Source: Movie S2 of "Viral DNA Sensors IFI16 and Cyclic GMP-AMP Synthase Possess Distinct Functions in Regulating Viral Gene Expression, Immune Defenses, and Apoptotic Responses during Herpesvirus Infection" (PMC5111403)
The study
The authors film fluorescently tagged IFI16 in living primary human foreskin fibroblasts infected with herpesviruses, and test which viral and protein components influence its behaviour. In uninfected cells, tagged IFI16 is diffuse in the nucleus and brighter in nucleoli.

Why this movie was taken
It compares recombinant HSV-1 strains. The caption lists d106 (lacks four of five immediate early genes, keeps icp0, carries gfp), d109 (lacks all immediate early genes; its genome cannot be transcribed or replicated) and mRFP-vp26 (red capsids). The file appears to join these clips one after another, probably in that order; the exact cut points are unsure. For d106 and d109, IFI16 is tagged with FusionRed (red). For mRFP-vp26, IFI16 is tagged with eGFP (green) and red marks the capsid protein VP26, so the meaning of red changes between clips. About 10 virus particles able to infect per cell; live spinning-disc confocal. Scale bar 10 µm, with a different magnification in the last clip. Frame interval not known.

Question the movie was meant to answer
Does the distribution or brightness of IFI16 change during infection with each virus, when and where, and is there any spatial relation to viral capsids?

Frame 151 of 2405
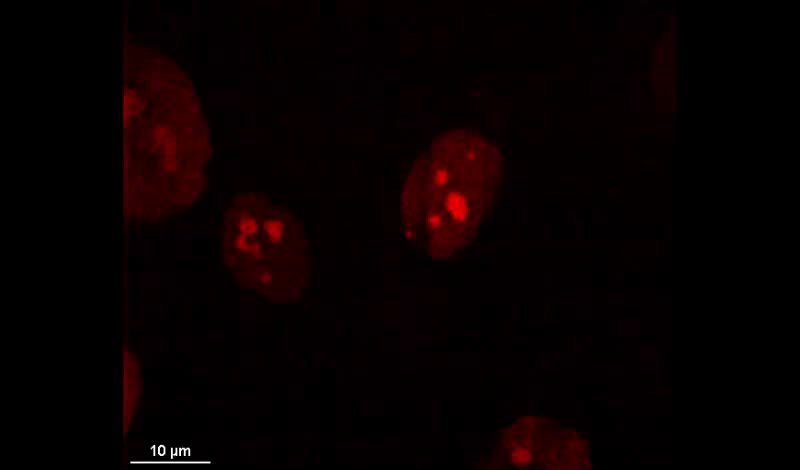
These human fibroblasts carry FusionRed-tagged IFI16, a mostly nuclear sensor whose HIN domains bind DNA without regard to sequence and whose pyrin domain lets it assemble into multimers. In other work, an incoming HSV-1 capsid docks at a nuclear pore and ejects its naked DNA into the nucleus, where IFI16 can gather on it, promoting interferon signalling and restricting viral transcription. ICP0, a viral ubiquitin ligase, is linked to IFI16 loss, although how directly is debated. The strains therefore test whether IFI16 responds to viral DNA alone or needs viral gene expression. The opening title names d106, which still makes ICP0, filmed from 0 to 12 hours at 3 minutes per frame.

For now IFI16 is mostly in its resting distribution: it fills the nucleoplasm faintly, leaves the cytoplasm dark and concentrates in a few large, irregular bodies per nucleus, almost certainly nucleoli. Expression differs between cells, as the two complete nuclei show. The brighter one also holds a tiny spot at its very edge, and another small one deeper in. The edge spot could be IFI16 on a newly arrived genome, but a small nucleolus or tag aggregate would look the same in one frame. No GFP from the virus is evident, so viral expression has probably not built up. Whether small spots appear, move or vanish will be the test.

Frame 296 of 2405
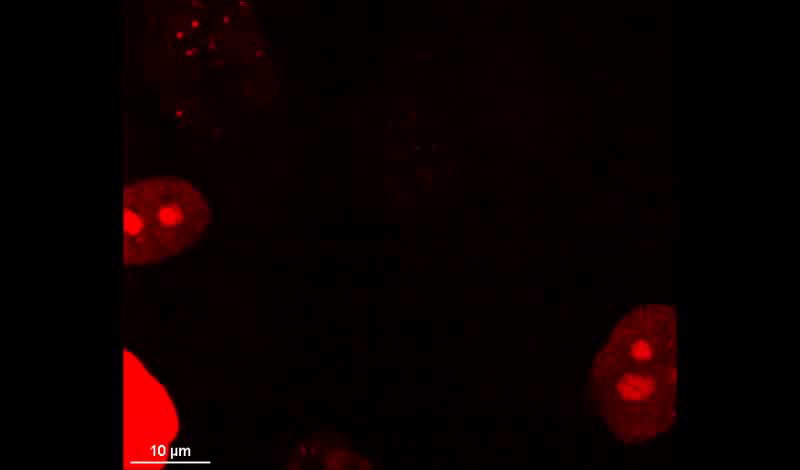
IFI16 goes through a full response in three nuclei, gathering into foci and then largely disappearing, while other cells keep theirs. The first is a nucleus that moves into view early: about an hour into infection by the title's timing, its nucleoli and nucleoplasm give way to roughly a dozen foci, and within another quarter of an hour these are gone too. The large nucleus and the migrating central one keep their IFI16 for longer, then also fill with foci. In the central nucleus many line one edge as its nucleoli dim, as expected if IFI16 multimerises on genomes entering mainly from one side; without a DNA label, that remains inference.

By now the large nucleus has lost nearly all its diffuse and nucleolar IFI16 but keeps several foci, and the central one is barely detectable. Bound IFI16 may therefore outlast the free pool. Bright nuclei nearby argue against bleaching, so infection-driven loss, probably involving ICP0, fits best; cell death or a focus shift is less likely. The unaffected cells may be uninfected or delayed.

The edge spot was not isolated. One or two such foci come and go at the rim of the same nucleus over the first 20 minutes or so and once more later, well before its wave. Such brief rim assembly fits IFI16 meeting individual incoming genomes.

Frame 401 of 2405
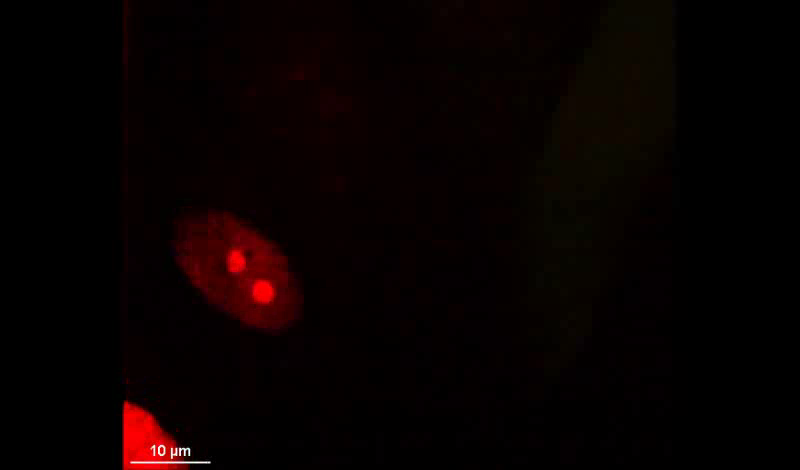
IFI16 loss now runs to completion in the responding cells, foci included. The large nucleus soon loses its remaining foci, the central one keeps only a very faint haze, and another nucleus below fades to a spot or two before vanishing. DNA-bound IFI16, if that is what the foci are, therefore outlasts the free pool only briefly. This would fit ICP0-driven degradation, though the movie does not show the mechanism.

One fibroblast migrates fully into view with IFI16 still in its nucleoplasm and two nucleoli, and the very strong expresser beside it also stays bright. Bleaching therefore cannot explain the losses; these cells may be uninfected, delayed or, in the bright one, holding too much IFI16 to clear visibly. The nucleus on the far side simply moved out of view.

From about three hours by the title's timing, faint GFP builds up, the first sign of viral gene expression. It starts in a nucleus whose residual haze can be followed back to the first cell that cleared IFI16, then shows through that cell's elongated cytoplasm. In this cell clearance therefore came first, by nearly two hours. That order does not prove that loss permits expression, because GFP needs time to mature and accumulate.

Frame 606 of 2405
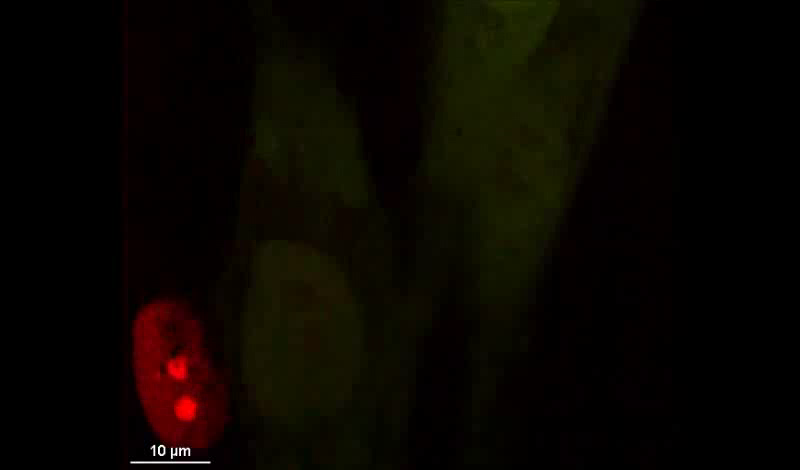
Viral gene expression is now building up in cells that have already cleared their IFI16, while the one cell that clearly keeps its IFI16 makes no detectable GFP. GFP rises gradually in at least two more fibroblasts and fills both nucleus and cytoplasm, as expected for a small protein that passes through nuclear pores. One has the large oval nucleus that lost its IFI16 foci earlier: its faint residual signal stays in view throughout, and GFP appears in it about three hours after those foci vanished and by now dominates. The other may be the central nucleus, but it leaves view in between.

So clearance precedes detectable expression again, which ties IFI16 loss to productive infection, probably through ICP0. It does not show whether losing IFI16 permits expression, because the reporter lags behind transcription. The IFI16-positive cell, probably uninfected or not expressing viral genes, keeps both nucleoli and forms no lasting foci; its brightness goes up and down, so that is likely focus. The very bright expresser moves out of view, so its fate is unknown.

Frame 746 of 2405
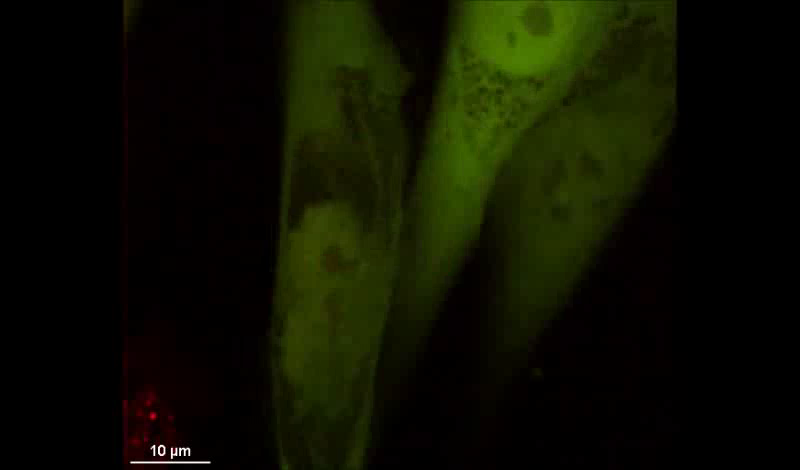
The fibroblast that had kept its IFI16 now goes through the same sequence as the earlier cells, so it was delayed rather than uninfected, as I had suggested. Its nucleoplasm and nucleoli stay loaded for most of the interval. Then small foci appear, several along the nuclear edge facing its neighbour, and soon afterwards the diffuse and nucleolar IFI16 collapses, leaving mainly a few foci. Such an abrupt loss after a long steady period does not look like bleaching, and although the nucleus is drifting out of view, the part still visible has dimmed too.

Foci that form first and outlast the free pool fit IFI16 multimerising on viral genomes just before clearance, probably through ICP0. This cell shows no clear GFP yet, so clearance precedes detectable reporter here; since GFP needs time to mature and accumulate, viral transcription may already have begun.

In the neighbours GFP keeps rising, at different rates, filling nucleoplasm and cytoplasm but largely sparing nucleoli and perinuclear organelles.

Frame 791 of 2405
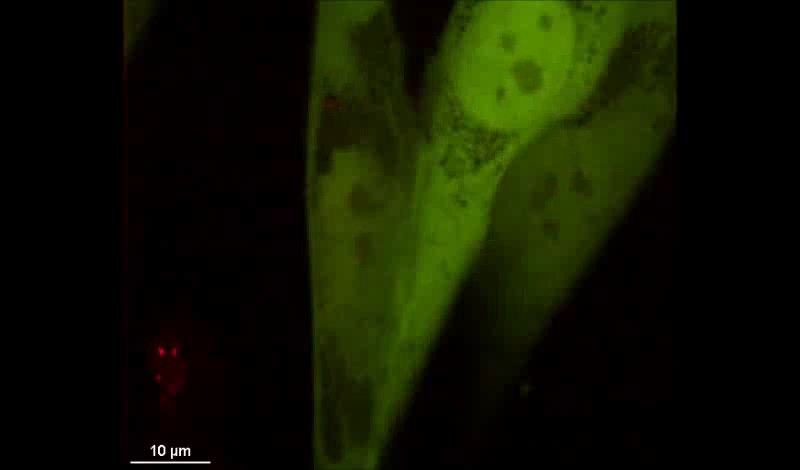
The late-responding fibroblast is now clearing its last IFI16. Its nucleus moves back into view, showing that the earlier dimming was not just drift: the nucleoplasmic pool is almost gone and no loaded nucleoli remain, yet a cluster of roughly ten small foci stands out. The foci then dwindle, leaving two clear ones and a few faint ones over a smaller area. This repeats the order seen in earlier cells, in which bound IFI16 outlasts the free pool only briefly, though nuclear shrinkage or a focus change could contribute. The cell still shows no GFP.

In the elongated neighbour, faint FusionRed remains in two nucleoli despite GFP throughout the cell. If this is residual IFI16, complete clearance is not needed for viral expression, so the opposite pattern I described is not absolute.

The strongest expresser gets brighter, partly because it moves further into view. Its GFP is denser in the nucleus than the cytoplasm, with nucleoli excluding it.

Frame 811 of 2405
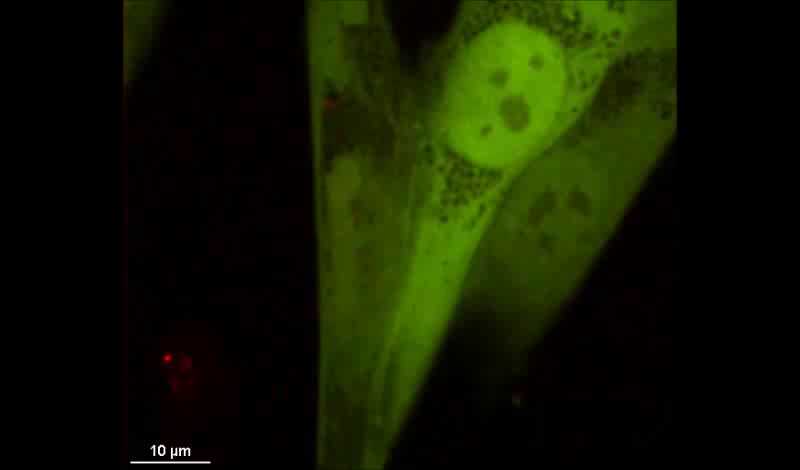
IFI16 clearance in the late-responding fibroblast is almost finished. Of its two clear foci, one stays bright while the other dims to about the level of the weak patch around it, and the smaller foci fade. The remaining signal spans only about 5 µm, less than a fibroblast nucleus, so it marks a remnant or the part still in focus. That the foci fade one by one suggests each assembly is dismantled separately, perhaps as ICP0 reaches it, though a focus shift could hide some. The cell still has no detectable GFP.

The strong expresser is still accumulating GFP, by roughly 15% in its nucleus over about 20 minutes, and its nuclear enrichment and nucleolar exclusion persist, so viral expression has not levelled off. The nucleus moves several micrometres along the cell, carrying its GFP-excluding organelles, while the adjacent nucleus moves less, so this is cell or nuclear movement rather than stage drift alone. The elongated neighbour's nucleolar FusionRed is now barely discernible, leaving residual IFI16 there uncertain.

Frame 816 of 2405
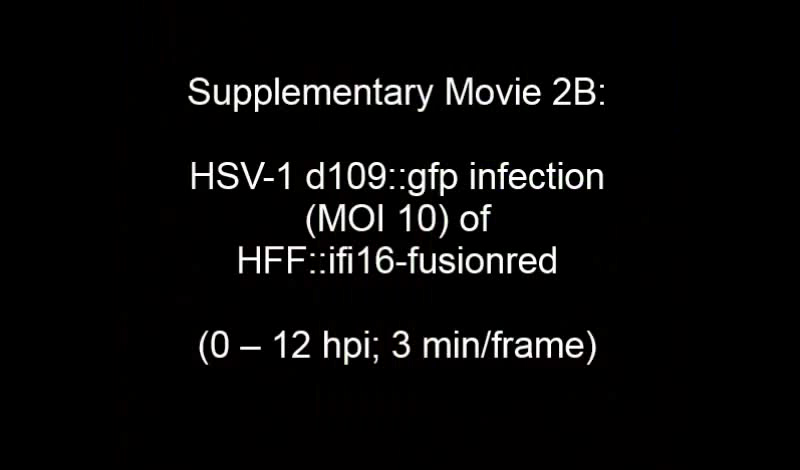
The d106 infection ends here, before the late-responding fibroblast is seen losing its last bright IFI16 focus or making GFP. Since GFP lagged clearance by two to three hours in the cells that could be followed, its absence here is no surprise. A title card now announces d109 in the same IFI16-FusionRed fibroblasts, with the same dose, duration and frame interval as d106: 0 to 12 hours after infection at 3 minutes per frame. The two clips can therefore be compared at equal times.

No cells are shown yet, but the comparison is informative. d109 still delivers its DNA but makes no immediate early proteins, ICP0 included. If IFI16 forms foci, incoming DNA and virion components suffice; if those foci and the diffuse pool then persist, the losses seen with d106 needed viral expression, most likely ICP0. d109 also carries gfp, but in other work fibroblasts largely silence this genome without ICP0, so missing GFP would not mean a cell is uninfected.

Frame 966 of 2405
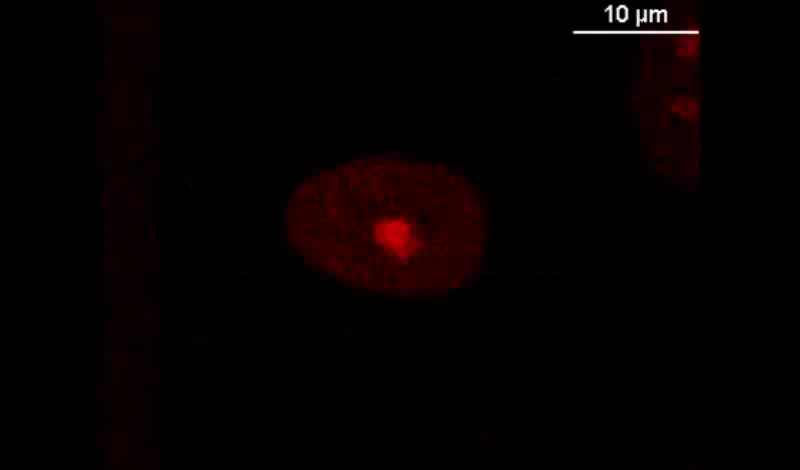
In the first cells shown from the d109 infection, IFI16 is still in its resting state. The complete nucleus, about 16 µm long, holds a thin, fairly even nucleoplasmic pool and one irregular body about 3 µm across, almost certainly a nucleolus. A neighbouring nucleus, only partly in view, has two similar bodies. The cytoplasm is dark in both cells, as expected for a protein imported into the nucleus and retained there.

Neither nucleus shows distinct small foci at its edge or inside. The simplest explanation is that few viral genomes have been released into these nuclei yet, or that too little IFI16 has gathered on them to stand out; some could also lie outside the focal plane. It is too early to say that IFI16 needs viral gene expression to respond. No GFP is detectable, which for this silenced genome says little about infection. This nucleus is now the baseline for judging whether foci form and whether its nucleolar and diffuse IFI16 survive without ICP0.

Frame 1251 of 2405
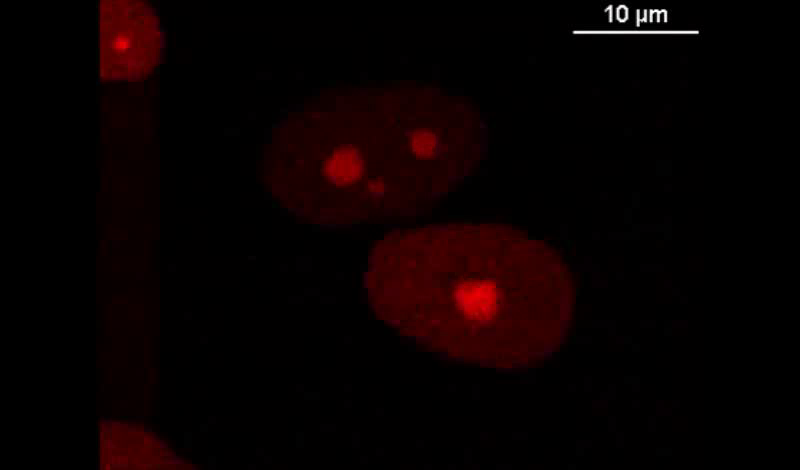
In the d109 infection IFI16 repeatedly forms brief foci at the nuclear edge, yet these fibroblasts keep their IFI16, unlike the responding cells with d106. The followed nucleus shows a distinct focus on at least five occasions, each at a different place about 1 to 1.5 µm inside its rim, the first within the first half hour by the title's timing. Most are seen for only a few minutes and the longest for about 15 to 20, and each time the rim then returns to even nucleoplasm. In the paper's mock-infected cells such foci are almost absent, so IFI16 is probably meeting successive incoming genomes, which needs no viral gene expression; passage through the focal plane could shorten some of them.

No wave of foci and no collapse follows. The nucleus moves several micrometres but holds its nucleoplasmic pool, slightly stronger if anything, and its single nucleolus stays loaded. A weaker expresser migrates in beside it and also retains IFI16 in three rounded bodies, probably nucleoli because they keep their arrangement as the nucleus turns.

So far this supports d106-driven loss depending on viral expression, probably ICP0. The foci suggest that this cell received genomes, but without a DNA label or GFP its infection is not proven.

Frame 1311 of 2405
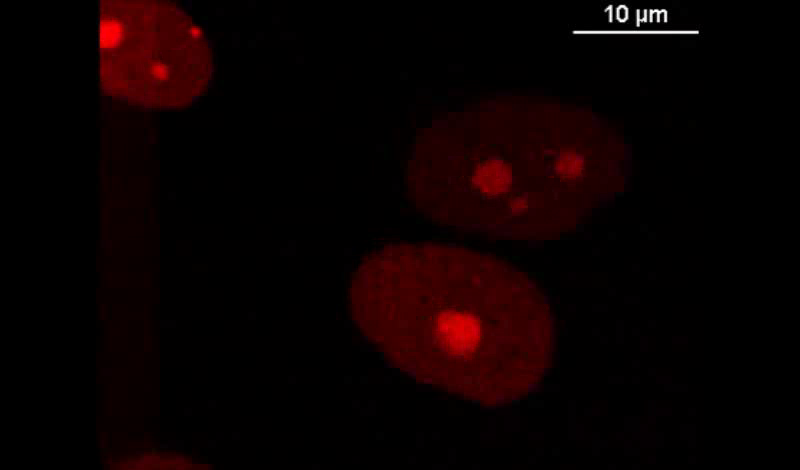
IFI16 is again gathering at the nuclear edge in the d109 infection, and the foci are brief. In the followed nucleus one small focus appears just inside the rim on the side away from its neighbour. It dims as a second forms a few micrometres along the same rim, and both are then gone. By the end, the brighter nucleus entering view has a sharp new focus at its own rim. Repeated appearance at the periphery of two nuclei makes chance aggregates less likely and fits IFI16 assembling on DNA near the pores that admit it, without viral transcription; passage through the focal plane remains possible.

The nucleoplasmic and nucleolar pools persist in all three cells, so these foci do not lead to IFI16 loss here. If they truly disassemble, they do so without ICP0, which weakens my earlier suggestion that ICP0 dismantles individual foci.

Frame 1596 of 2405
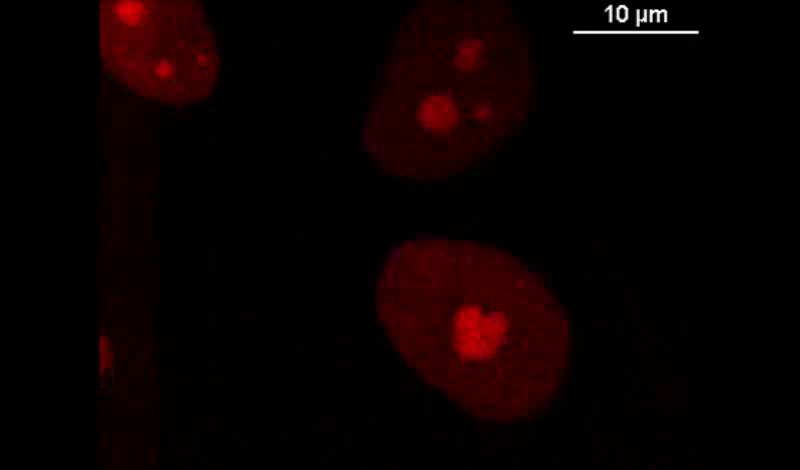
Without viral immediate early proteins, IFI16 keeps making short-lived rim foci in the d109-infected culture but persists instead of collapsing. All three nuclei take part. The followed nucleus forms one focus at its rim and then a second at the opposite end, and another about an hour and a half later; its weaker neighbour forms a single one; and the brighter cell, after losing its earlier focus, makes a very bright one at its edge and later another that is fading by now. None lasts more than about 20 minutes by the title's timing, and after each the nucleoplasm and nucleoli around it stay loaded. If these foci are IFI16 on viral DNA, assembly alone does not trigger clearance, and genomes are still being met many hours into infection. The d106 losses therefore needed viral expression, most likely ICP0.

The neighbour turns by about 50–60° while its three bodies keep their arrangement, supporting their identity as nucleoli. All the nuclei dim together once and recover, so that was focus or illumination rather than loss. The followed nucleolus looks notched through the last part of the interval and ends slightly broader, probably from nuclear turning or a changed optical section. No GFP is evident.

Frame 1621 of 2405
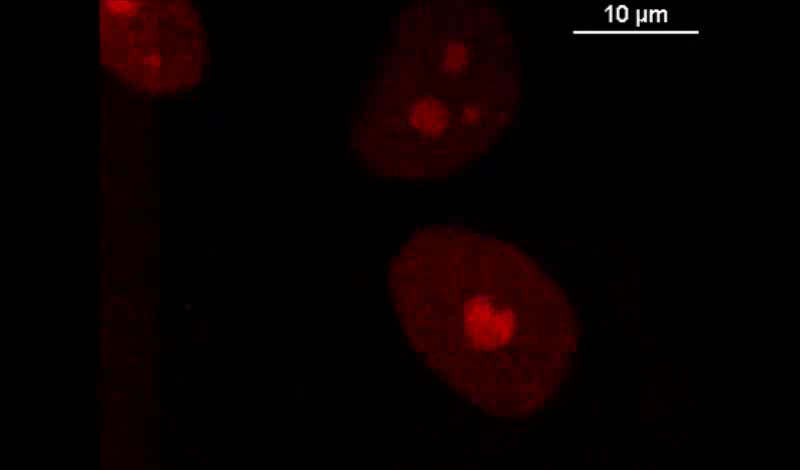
The d109-infected fibroblasts still keep their IFI16, and no lasting foci form. The faint rim spots in the brighter cell and the followed nucleus are soon lost, while the nucleoplasm around them stays loaded, so any IFI16 gathered on viral DNA there was short-lived or left the focal plane. At the end, a weak spot lies near the neighbour's rim, too close to background to count as a new assembly.

The followed nucleus drifts by about 1 µm, and its nucleolus stays bright and keeps its notch throughout. The notch is therefore a stable feature of the nucleolus in this section and gives no sign of a viral effect. In the brighter cell, the smaller body blurs into the nucleoplasm as the nucleus shifts toward the edge of view. A small focus change is likelier than IFI16 loss, because the nucleoplasmic pool does not collapse.

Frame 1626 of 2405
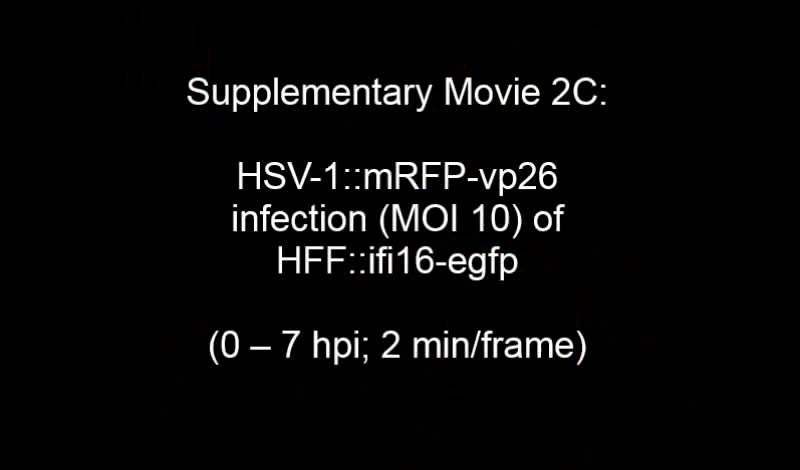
The d109 infection ends with all three visible nuclei still holding nucleoplasmic and nucleolar IFI16, at what its title implies is about 12 hours. d106 keeps only ICP0 of the immediate early proteins that d109 lacks, so the contrast points to ICP0 for the d106 losses, although infection of these d109 cells was never shown directly.

A title card, with no cells yet, now introduces mRFP-VP26 virus in IFI16-eGFP fibroblasts, at the same dose, for 0–7 hours at 2 minutes per frame. GFP now reports IFI16 rather than viral expression, and mRFP marks VP26, a small protein on the outer capsid shell. This supplies the missing infection marker: if IFI16 gathers inside the rim opposite a docked capsid, DNA entering there becomes a much stronger explanation. VP26 stays on the shell after DNA leaves, so a capsid cannot show when it empties, and later nuclear mRFP could be newly made VP26. This virus presumably makes ICP0, so IFI16 loss is expected.

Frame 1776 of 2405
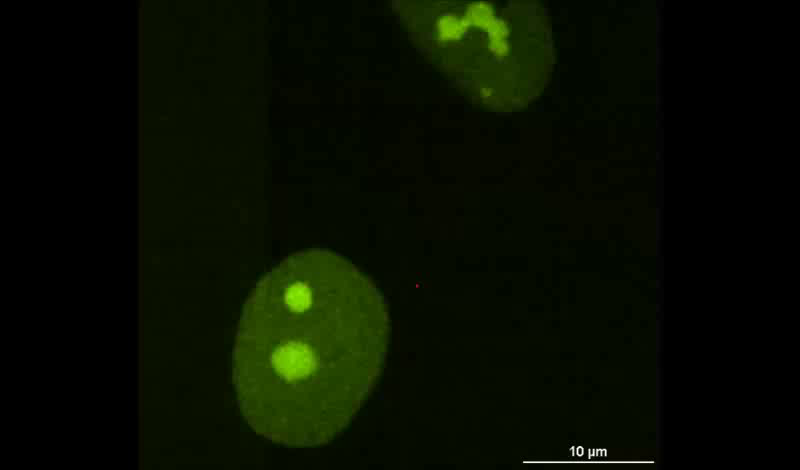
In the first cells shown from the mRFP-VP26 infection, IFI16 is essentially in its resting state. The complete nucleus, about 12 by 15 µm, holds an even nucleoplasmic pool and two compact, strongly loaded bodies, almost certainly nucleoli. Its neighbour, partly out of view, has a lobed, chain-like nucleolus, perhaps several touching or fused ones. The dark cytoplasm shows that the eGFP tag, like FusionRed, leaves IFI16 nuclear.

The neighbour also has one small IFI16 spot, roughly 1 µm inside its rim. No VP26 signal lies beside it, so a small nucleolus or aggregate is as plausible as IFI16 on viral DNA, although the capsid could lie outside this thin optical section.

One VP26-sized point sits about 2 µm outside the complete nucleus, with no IFI16 focus at the facing rim. It may be a capsid that has not docked, but noise can look the same in one frame. Whether it moves to the rim, and whether IFI16 then gathers there, is the test.

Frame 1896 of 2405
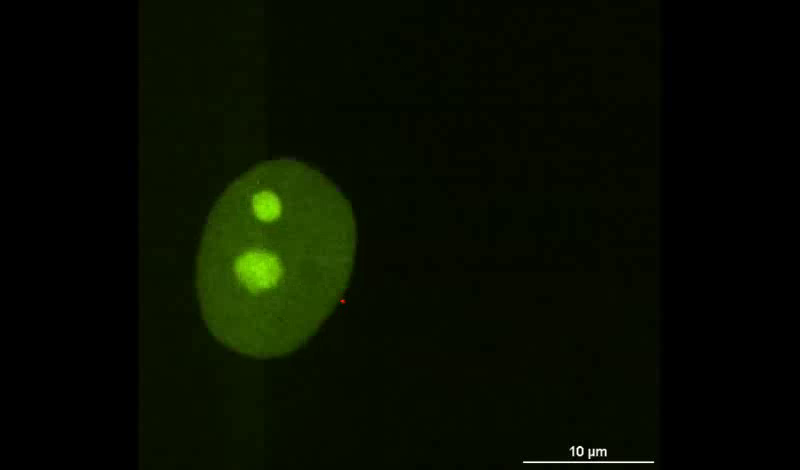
IFI16 assembles just inside the nuclear envelope beside a viral capsid, the pairing I had been waiting for. A bright, compact focus appears at the rim of the complete nucleus within the first ten minutes and stays, with one dip, for at least another ten. In its later views a VP26 point lies about 0.5 µm away on its outer side. This strongly suggests that IFI16 multimerises on DNA being ejected through a nuclear pore, although the DNA itself is unlabelled. The focus is first seen with no VP26 beside it, so either the capsid was briefly out of the thin section or IFI16 was already there.

Once the focus is gone, the VP26 point flickers in and out of detection but keeps returning at the same site as the nucleus moves, as expected for a docked capsid, perhaps already empty. The IFI16 may have dispersed, or the genome may have moved out of the optical section.

The nucleoplasmic and nucleolar pools stay intact, so assembly precedes any ICP0-like loss. Two other capsids pass near the opposite rim without a focus, so proximity alone is not enough. The neighbour's spot persists as that cell leaves view, which favours a small nucleolus or aggregate.

